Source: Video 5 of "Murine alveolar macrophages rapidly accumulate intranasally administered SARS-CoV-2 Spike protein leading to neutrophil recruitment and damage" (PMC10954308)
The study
The authors give fluorescently labelled recombinant SARS-CoV-2 Spike protein to mice and to cultured human and mouse cells, and ask which cells and receptors interact with it and what effects it has.

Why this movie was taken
It is part of the tests of candidate receptors. Three kinds of live human HEK293 cells were plated together in equal numbers: a stable line expressing human Siglec-5-GFP (green), a stable line expressing human ACE2-OFP (red), and untransfected cells (visible only in grey transmitted light, DIC). Spike trimer labelled with Alexa Fluor 647 (blue; 1 µg/ml) was added 1 h before imaging. Confocal, 40x lens, 3 µm z-projection. Five panels show the same field: top left, fluorescence over DIC; top middle, green, red and blue; top right, green and blue; bottom middle, red and blue; bottom right, blue alone. The caption gives 23 s between frames; the printed clock (h:min:s) runs from 0:00:00 to 0:03:54. Scale bars 20 µm.

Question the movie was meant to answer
Where is the Spike signal relative to each of the three cell types, and does its position or amount change over time?

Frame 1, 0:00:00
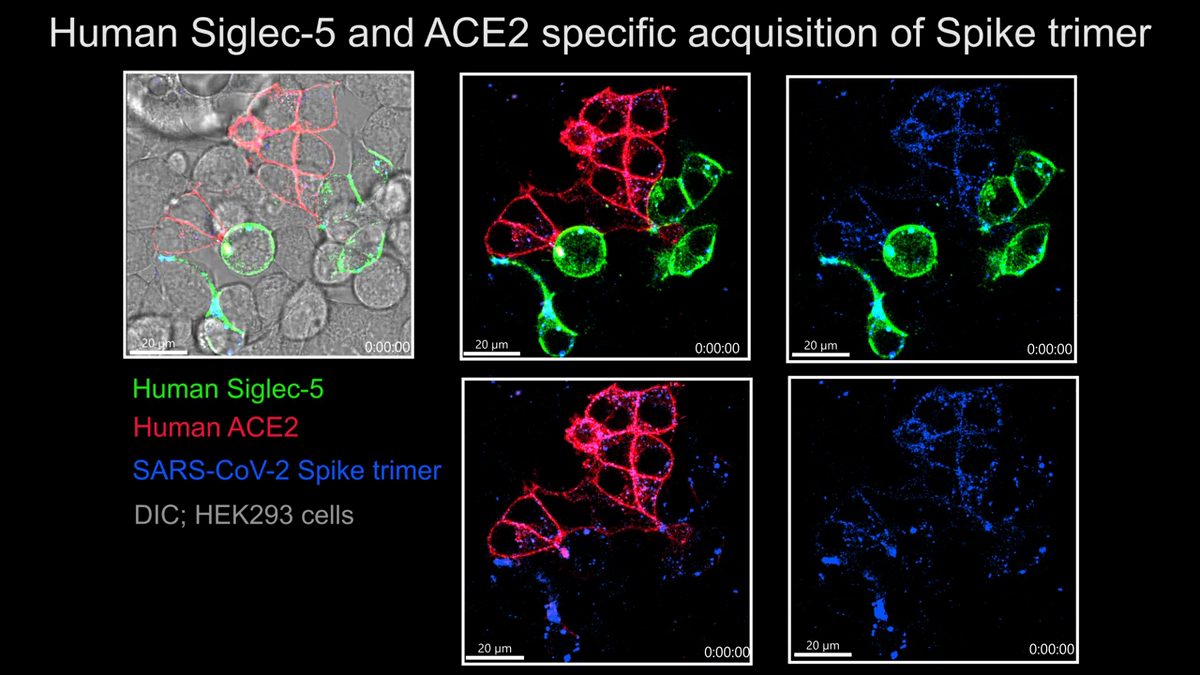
Two receptor-bearing HEK293 populations have already captured Spike after an hour's exposure, while the untransfected cells between them serve as an internal control for receptor-independent sticking. ACE2 is a membrane carboxypeptidase that binds Spike's receptor-binding domain. Siglec-5 is a lectin of myeloid cells that recognises sialic acids, so it probably engages sialylated glycans on Spike. Either receptor could hold the trimer at the surface or carry it inward by endocytosis. With purified protein and no virus, the movie probes binding and trafficking, not infection.

ACE2-OFP traces the plasma membranes and cell-cell contacts of a cohesive cluster, where Spike forms many fine puncta along the borders and some inside the outlines, possibly in endosomes. Siglec-5-GFP cells carry Spike unevenly, in fewer but larger patches: the heaviest coincide with Siglec-5 along the process and neck of an elongated cell, and another lies where a rounded cell touches an ACE2 cell. Such patches could be receptor clusters, internalised cargo or aggregated trimer, and a 3 µm projection cannot fully separate surface from interior. Untransfected cells, visible only by DIC, show little Spike beyond scattered specks. Capture therefore follows receptor expression, but one frame cannot show whether Spike is still accumulating or moving.

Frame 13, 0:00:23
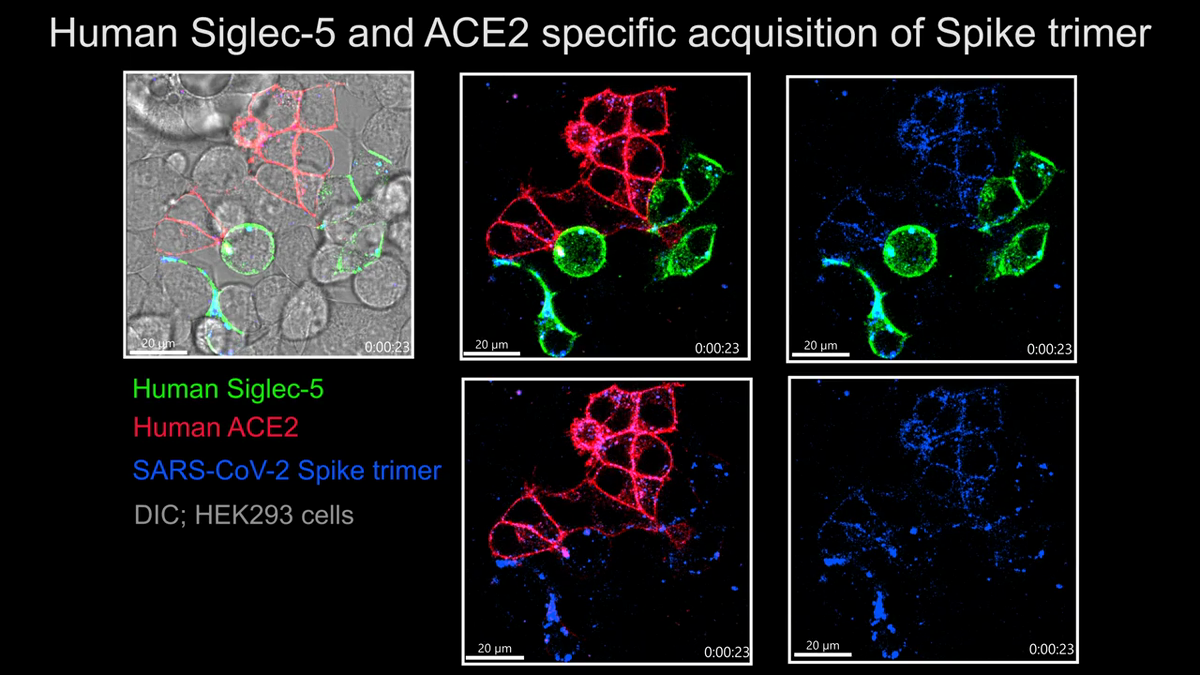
Spike's distribution among the three populations holds steady over these 23 s, as expected if most of this signal was captured during the preceding hour. The large Siglec-5-associated patches keep their places along the elongated cell's process and neck and on the rounded cell where it meets its ACE2 neighbour. That persistence fits receptor-bound clusters or slowly moving cargo better than loosely drifting protein, though adherent aggregates would also stay put.

Siglec-5-GFP itself fades by about a tenth in every Siglec-5 cell, without a matching shared loss of Spike, so fluorophore bleaching is likelier than receptor removal. In the outer process of the elongated cell, Siglec-5 also drops out over about 2.5 µm, leaving Spike-rich membrane at the tip apparently detached; thinning or a slight focus shift could do this.

In the ACE2 cluster, Spike still beads the borders, while the smallest puncta cannot be matched one to one. No transfer between cells or clear uptake event is visible, and untransfected cells remain almost free of Spike.

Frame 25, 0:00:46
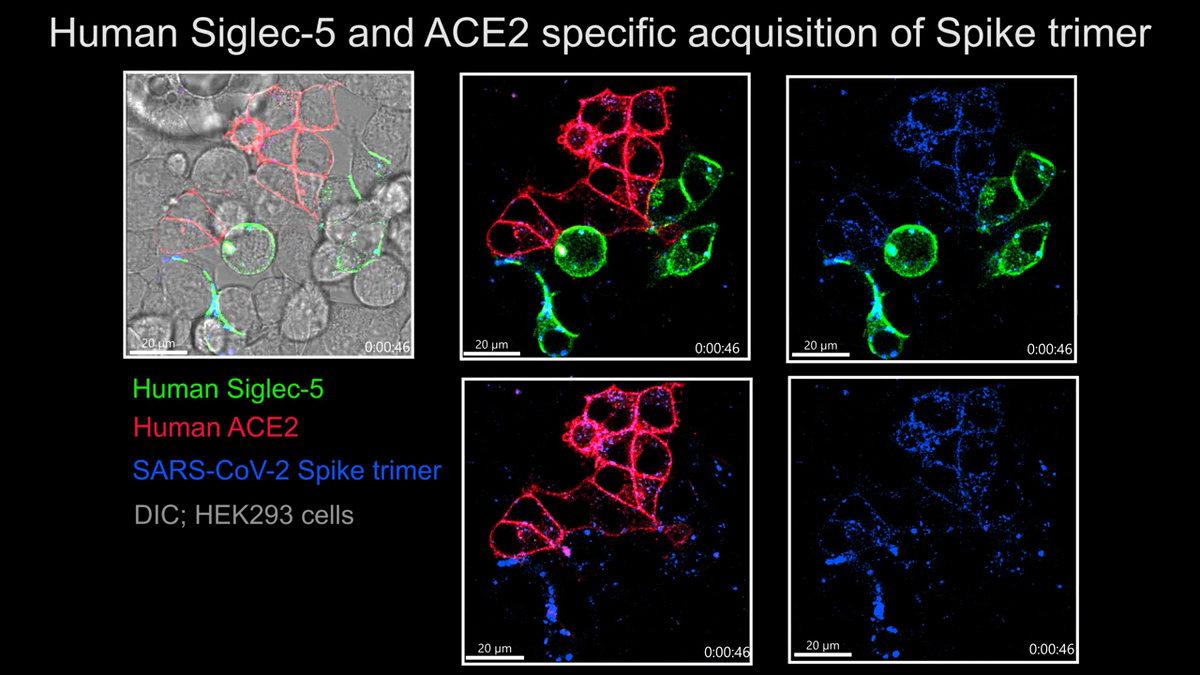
The cells keep the Spike they had already captured, with no clear gain, loss or transfer between populations. In the elongated Siglec-5 cell, the interruption in the outer process widens to nearly 6 µm, with only a faint haze of Spike beside it, while the neck keeps its solid Spike band and separate beads appear only above and below it. The Spike patch where a flat Siglec-5 cell meets the ACE2 cluster is also fainter. Membrane thinning or cargo movement could do this, but a small focal change is also possible. Siglec-5-GFP again fades by about a tenth in all its cells, probably through bleaching, which makes a thin process easier to lose.

The rounded ACE2 cell carries the fringe of fine, ACE2-bearing projections it had from the start, and one now appears as a hollow, bleb-like bulge, so its surface is actively remodelling. Spike is again beaded along ACE2 borders. The bright patch on the rounded Siglec-5 cell stays at its ACE2 contact, consistent with a stable cluster or adherent aggregate. Untransfected cells still carry little Spike.

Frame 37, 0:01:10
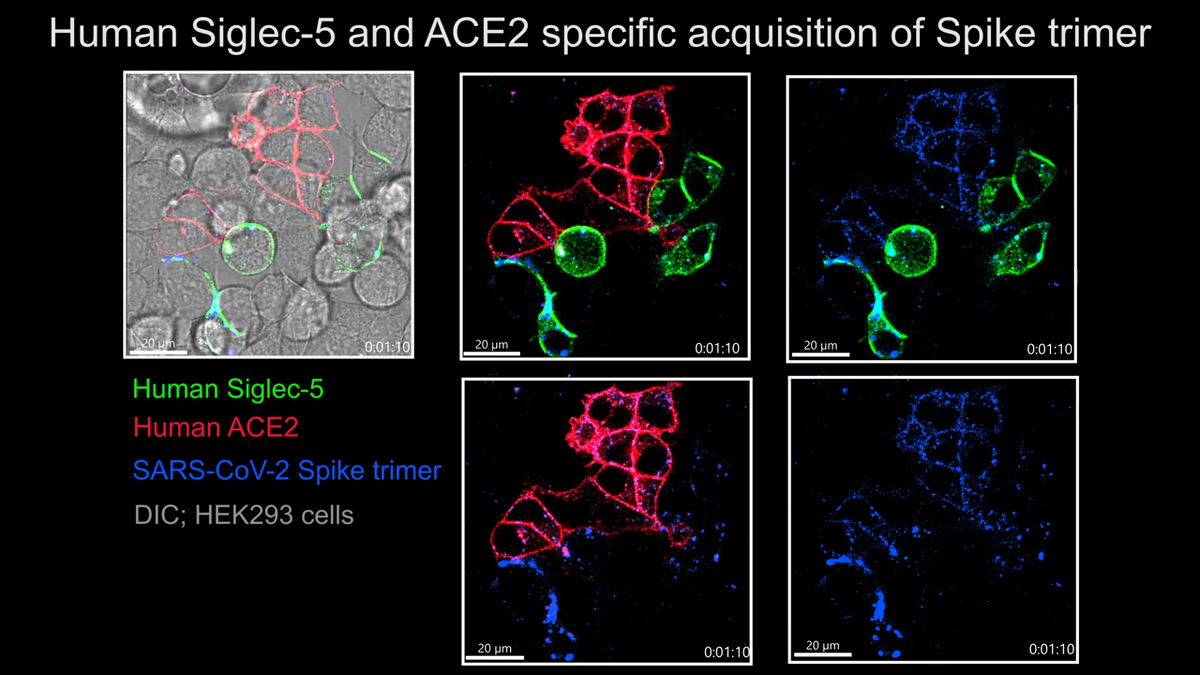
The Siglec-5 cells are holding their large Spike deposits in place. In the elongated cell, the interruption in the outer process shrinks from nearly 6 µm to breaks of under 1 µm; Siglec-5 there is still weak, and a Spike clump occupies much of the former gap. The neck keeps the solid Spike band it has had throughout. Real severing would be unlikely to reverse so quickly, so a thin process moving partly out of the section and back is the better explanation. A slight focal shift would do this, and the ACE2 cluster also brightens by about 1%, but a change that small is weak support.

The rounded ACE2 cell keeps changing its outline: the bleb-like bulge has gone from its earlier place and a new ring-shaped one stands nearby. The rounded Siglec-5 cell keeps its bright patch at the ACE2 contact, as a stable receptor cluster or adherent aggregate would. ACE2 cells still carry Spike as fine beads along shared borders, with some puncta inside the outlines, which may be endosomes or membrane above or below the midplane. Untransfected cells remain nearly free of Spike.

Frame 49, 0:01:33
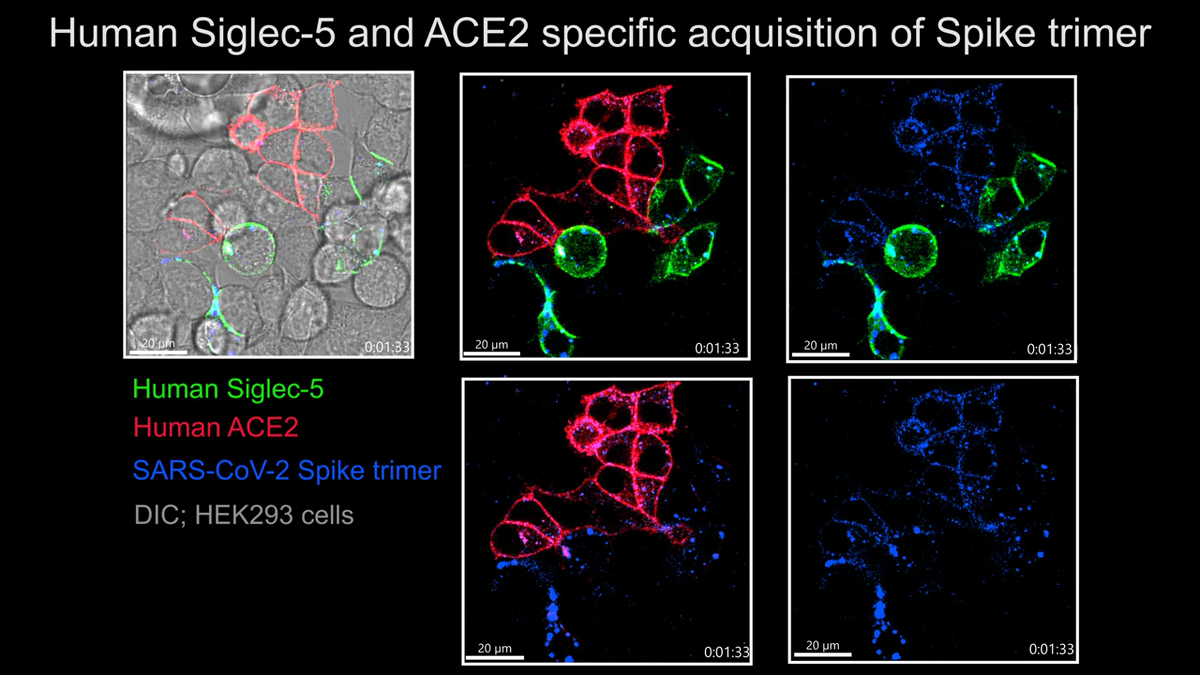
The Siglec-5 cells again hold their Spike deposits rather than redistributing them. In the elongated cell, Siglec-5 drops out of about 4.6 µm of the outer process, much as at 0:00:46, while the neck stays packed with Spike and has beads above and below. Siglec-5 on the rounded cell and ACE2 in the cluster dim slightly at the same step, by about 1 to 4%. A shared cause such as a small focal change therefore explains this better than repeated breaking and rejoining of one process.

One cell of the smaller ACE2 group shows a knot of Spike puncta overlapping an ACE2 patch beside its dark, probably nuclear region. That ACE2 patch has been visible from the start with a similar Spike load, so the knot is a return after a dimmer spell rather than new arrival. Spike bound to ACE2 is known to enter HEK293T cells with its receptor (PMC8304749), so these may be endosomes near the nucleus, but membrane folds within the 3 µm projection could look the same, and no inward movement was seen. The rounded Siglec-5 cell keeps its contact patch, and untransfected cells gain no obvious Spike.

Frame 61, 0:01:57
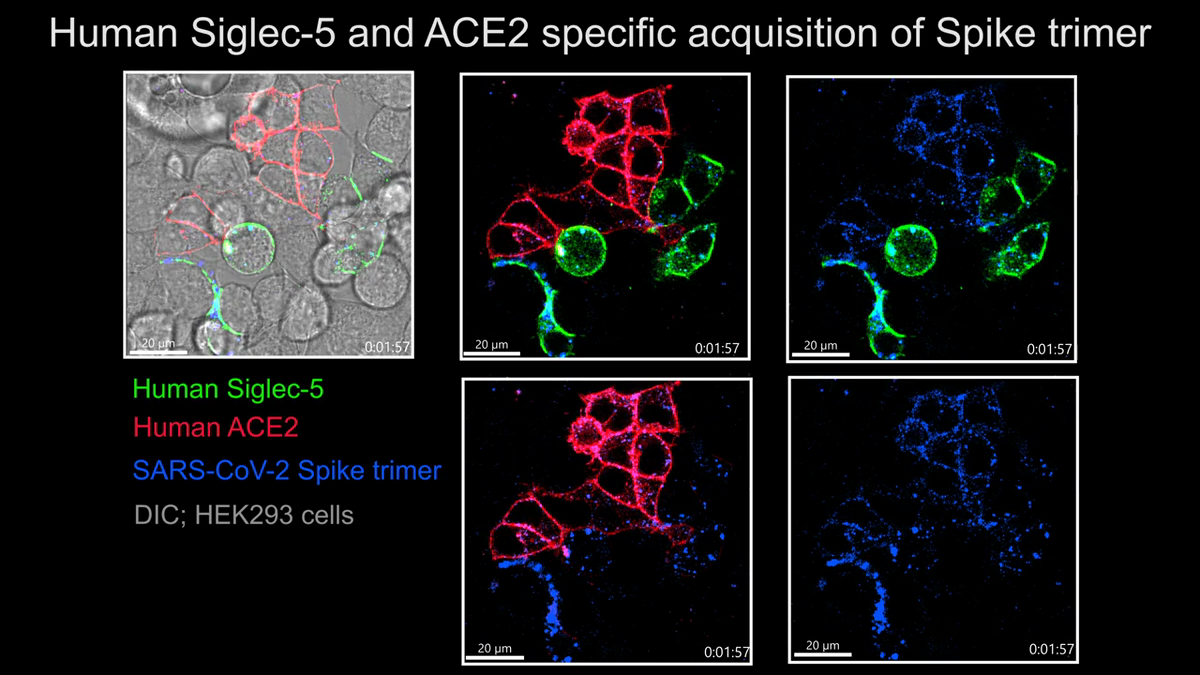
The Siglec-5 cells still carry their Spike, and the elongated cell's outer process shows the main change: Spike there about doubles, while Siglec-5 rises by only a fifth. Siglec-5 still has a gap of about 3 µm, bridged by large Spike clumps, so the process looks continuous only when both signals are combined. Siglec-5 on the rounded cell and ACE2 in the cluster brighten by 1 to 2% at the same step, having dimmed at the last one. This shared rise and fall strengthens the focal explanation, but the excess of Spike means that some clumps lie off the Siglec-5-rich membrane, perhaps at another height or on a neighbour.

In the lower of the flat Siglec-5 cells, Spike over the granular body rises by about half, while its dark, probably nuclear region stays near 53 µm². Cargo movement, or a slightly different section through the cytoplasm, could bring those spots into view; a wave of endocytosis is not shown.

In the smaller ACE2 group, the Spike knot persists inside the outline but looks looser. The rounded Siglec-5 cell keeps its contact patch, and untransfected cells show no obvious gain.

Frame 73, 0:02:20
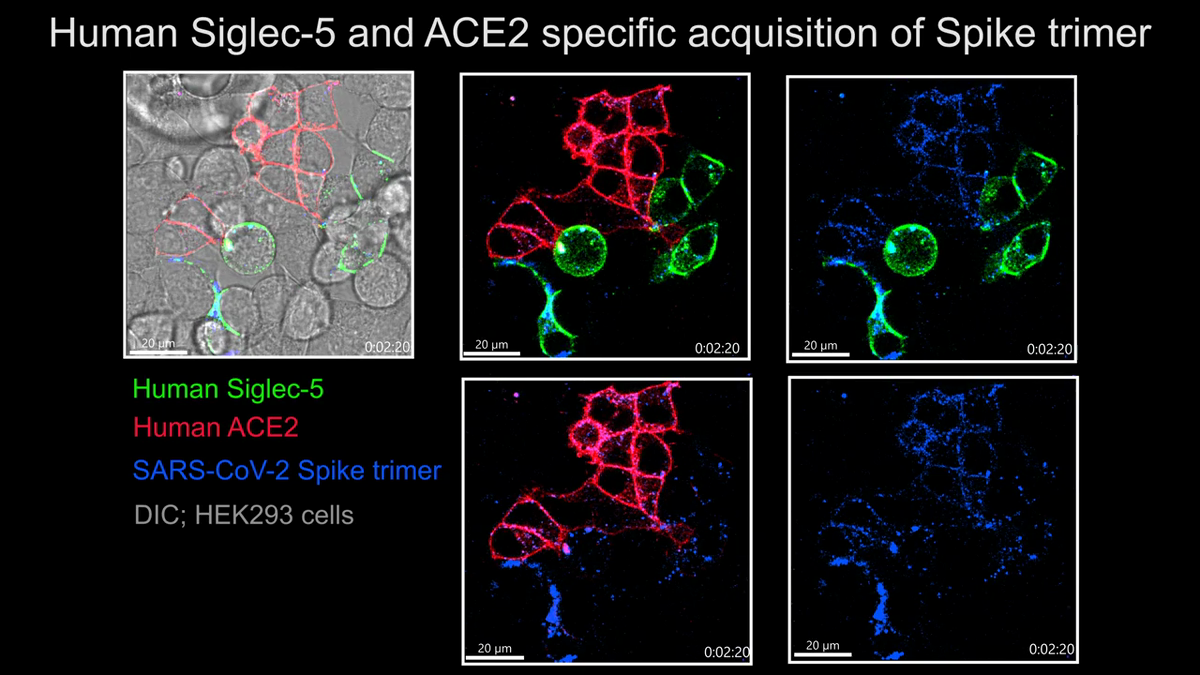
The Siglec-5 and ACE2 cells still hold their captured Spike, with no clear net uptake or loss. In the elongated cell, Spike along the outer process falls back by about two fifths and Siglec-5 dims, though the receptor-poor breaks are now shorter than 1 µm. ACE2 in the large cluster and Siglec-5 on the rounded cell dip together again, as a small focal change would cause. One change is more likely real: a thin Siglec-5-bearing protrusion beside the neck, about 1 µm long until now, reaches nearly 3 µm, as an extending filopodium would.

In the lower flat Siglec-5 cell, the probable nucleus is slightly larger, near 60 µm², and Spike spots over the body remain at their raised level.

In the smaller ACE2 group, Spike over the internal ACE2 patch falls by about a sixth while ACE2 there is unchanged. Endosomes may have dispersed or moved out of section. At the free corner of the large ACE2 cluster, where ACE2 strands project, Spike collects more heavily than at any earlier time point, perhaps by gathering of bound Spike as the edge pulls in. The rounded Siglec-5 cell keeps its contact patch, and untransfected cells still show little Spike.

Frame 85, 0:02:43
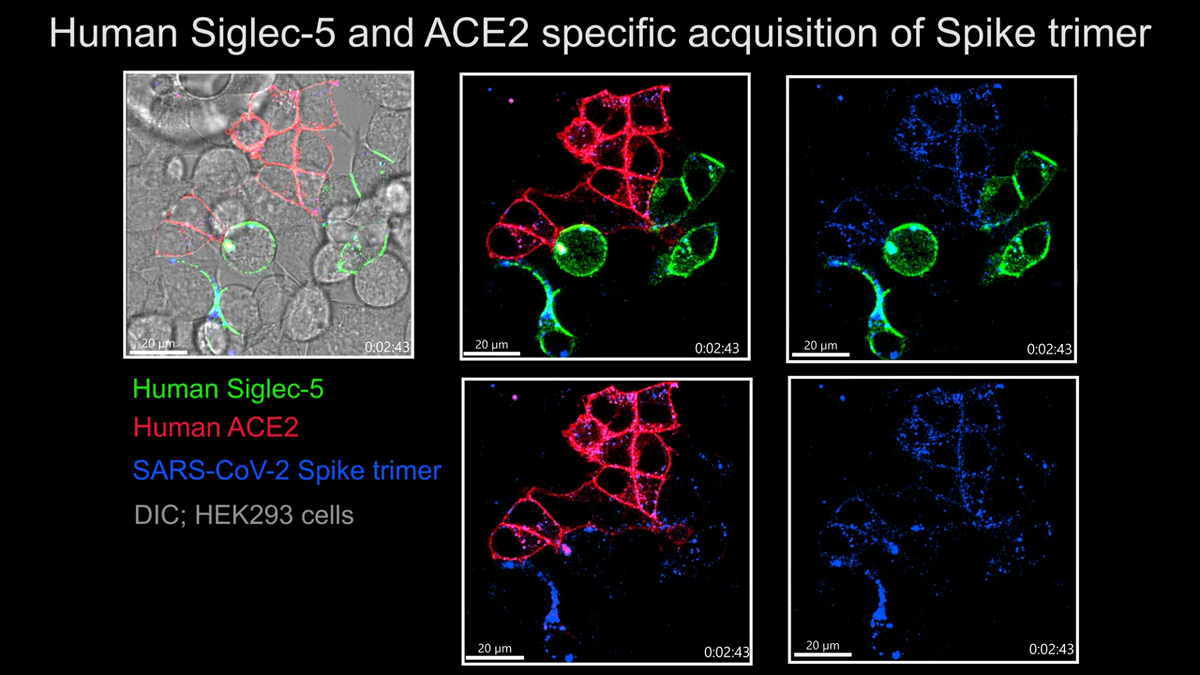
The Siglec-5 and ACE2 cells still carry their Spike. The rounded ACE2 cell shows a slow change: its ACE2-dim centre, about 6 µm across at the start, now measures about 8.5 µm. The cell may be spreading or swelling, or the section may be drifting toward its widest part. Spike puncta over that centre are more numerous than at the last time point, but no more so than in the first minute, so they are not a new arrival.

In the lower flat Siglec-5 cell, the probable nucleus stays near 60 µm², while Spike over the granular body falls back by about a quarter. The elongated cell's process is nearly continuous, with Siglec-5 breaks of about 1 µm, and its neck protrusion persists. These changes do not move together, so no single cause, whether focus or simultaneous endocytosis, explains them all.

Puncta over the face of the rounded ACE2 cell weaken the case for counting every punctum inside an outline as endosomal: some are probably receptor-bound Spike on the upper or lower membrane, seen face-on. Genuine endosomes may be mixed among them. The rounded Siglec-5 cell keeps its contact patch, the elongated cell's neck stays heavily loaded, and untransfected cells show no obvious gain.

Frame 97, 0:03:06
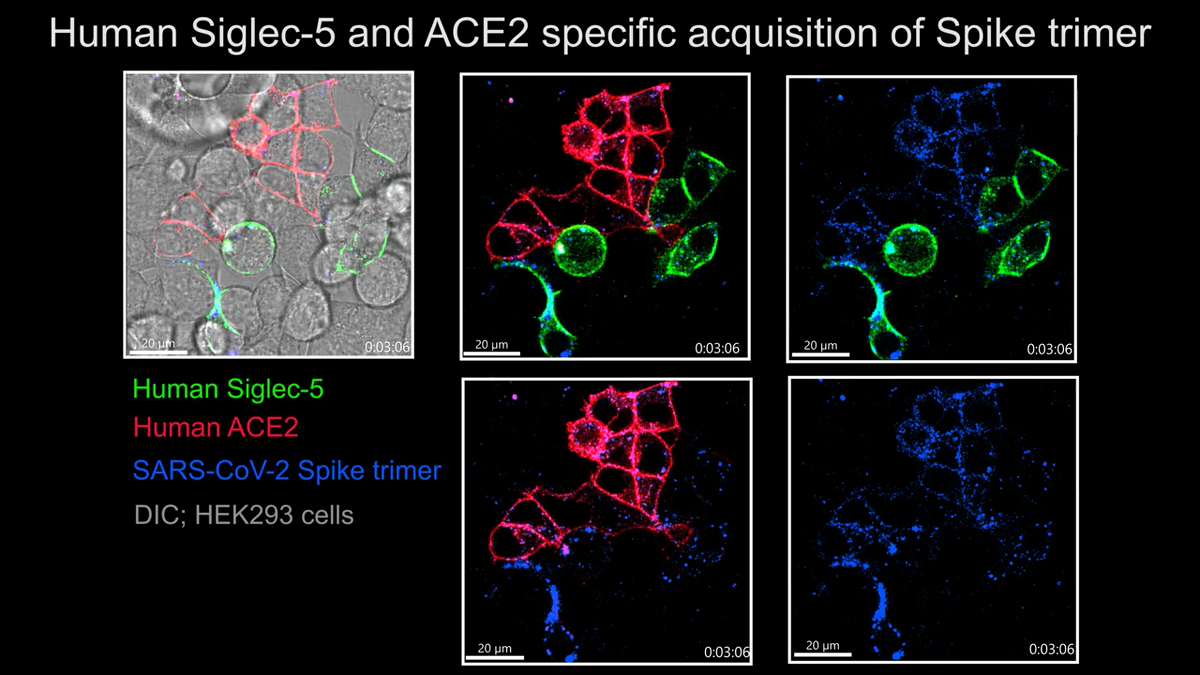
The Siglec-5 and ACE2 cells go on carrying captured Spike, with no clear lasting gain or loss. The elongated cell's process is now nearly unbroken, and Spike along it rises by about a third; Siglec-5 on the rounded cell and ACE2 and Spike in the large cluster rise a little too, by 2 to 10%, so a slightly better-placed section probably contributes. The protrusion beside the neck is still there. Below the neck, the Siglec-5 rim encloses a dark centre, and Spike beads line both sides of it. Spike there probably sits on the plasma membrane or in thin cytoplasm around the nucleus, and this view cannot separate the two.

The rounded ACE2 cell keeps its fringe of projections and its widened, ACE2-dim centre, now about 8 µm across, with fewer Spike puncta in the middle. In the lower flat Siglec-5 cell, Spike over the body is unchanged and the probable nucleus measures slightly smaller, about 55 µm², within the variation seen so far.

The rounded Siglec-5 cell keeps its contact patch, and untransfected cells still show only scattered specks, so Spike still follows receptor expression.

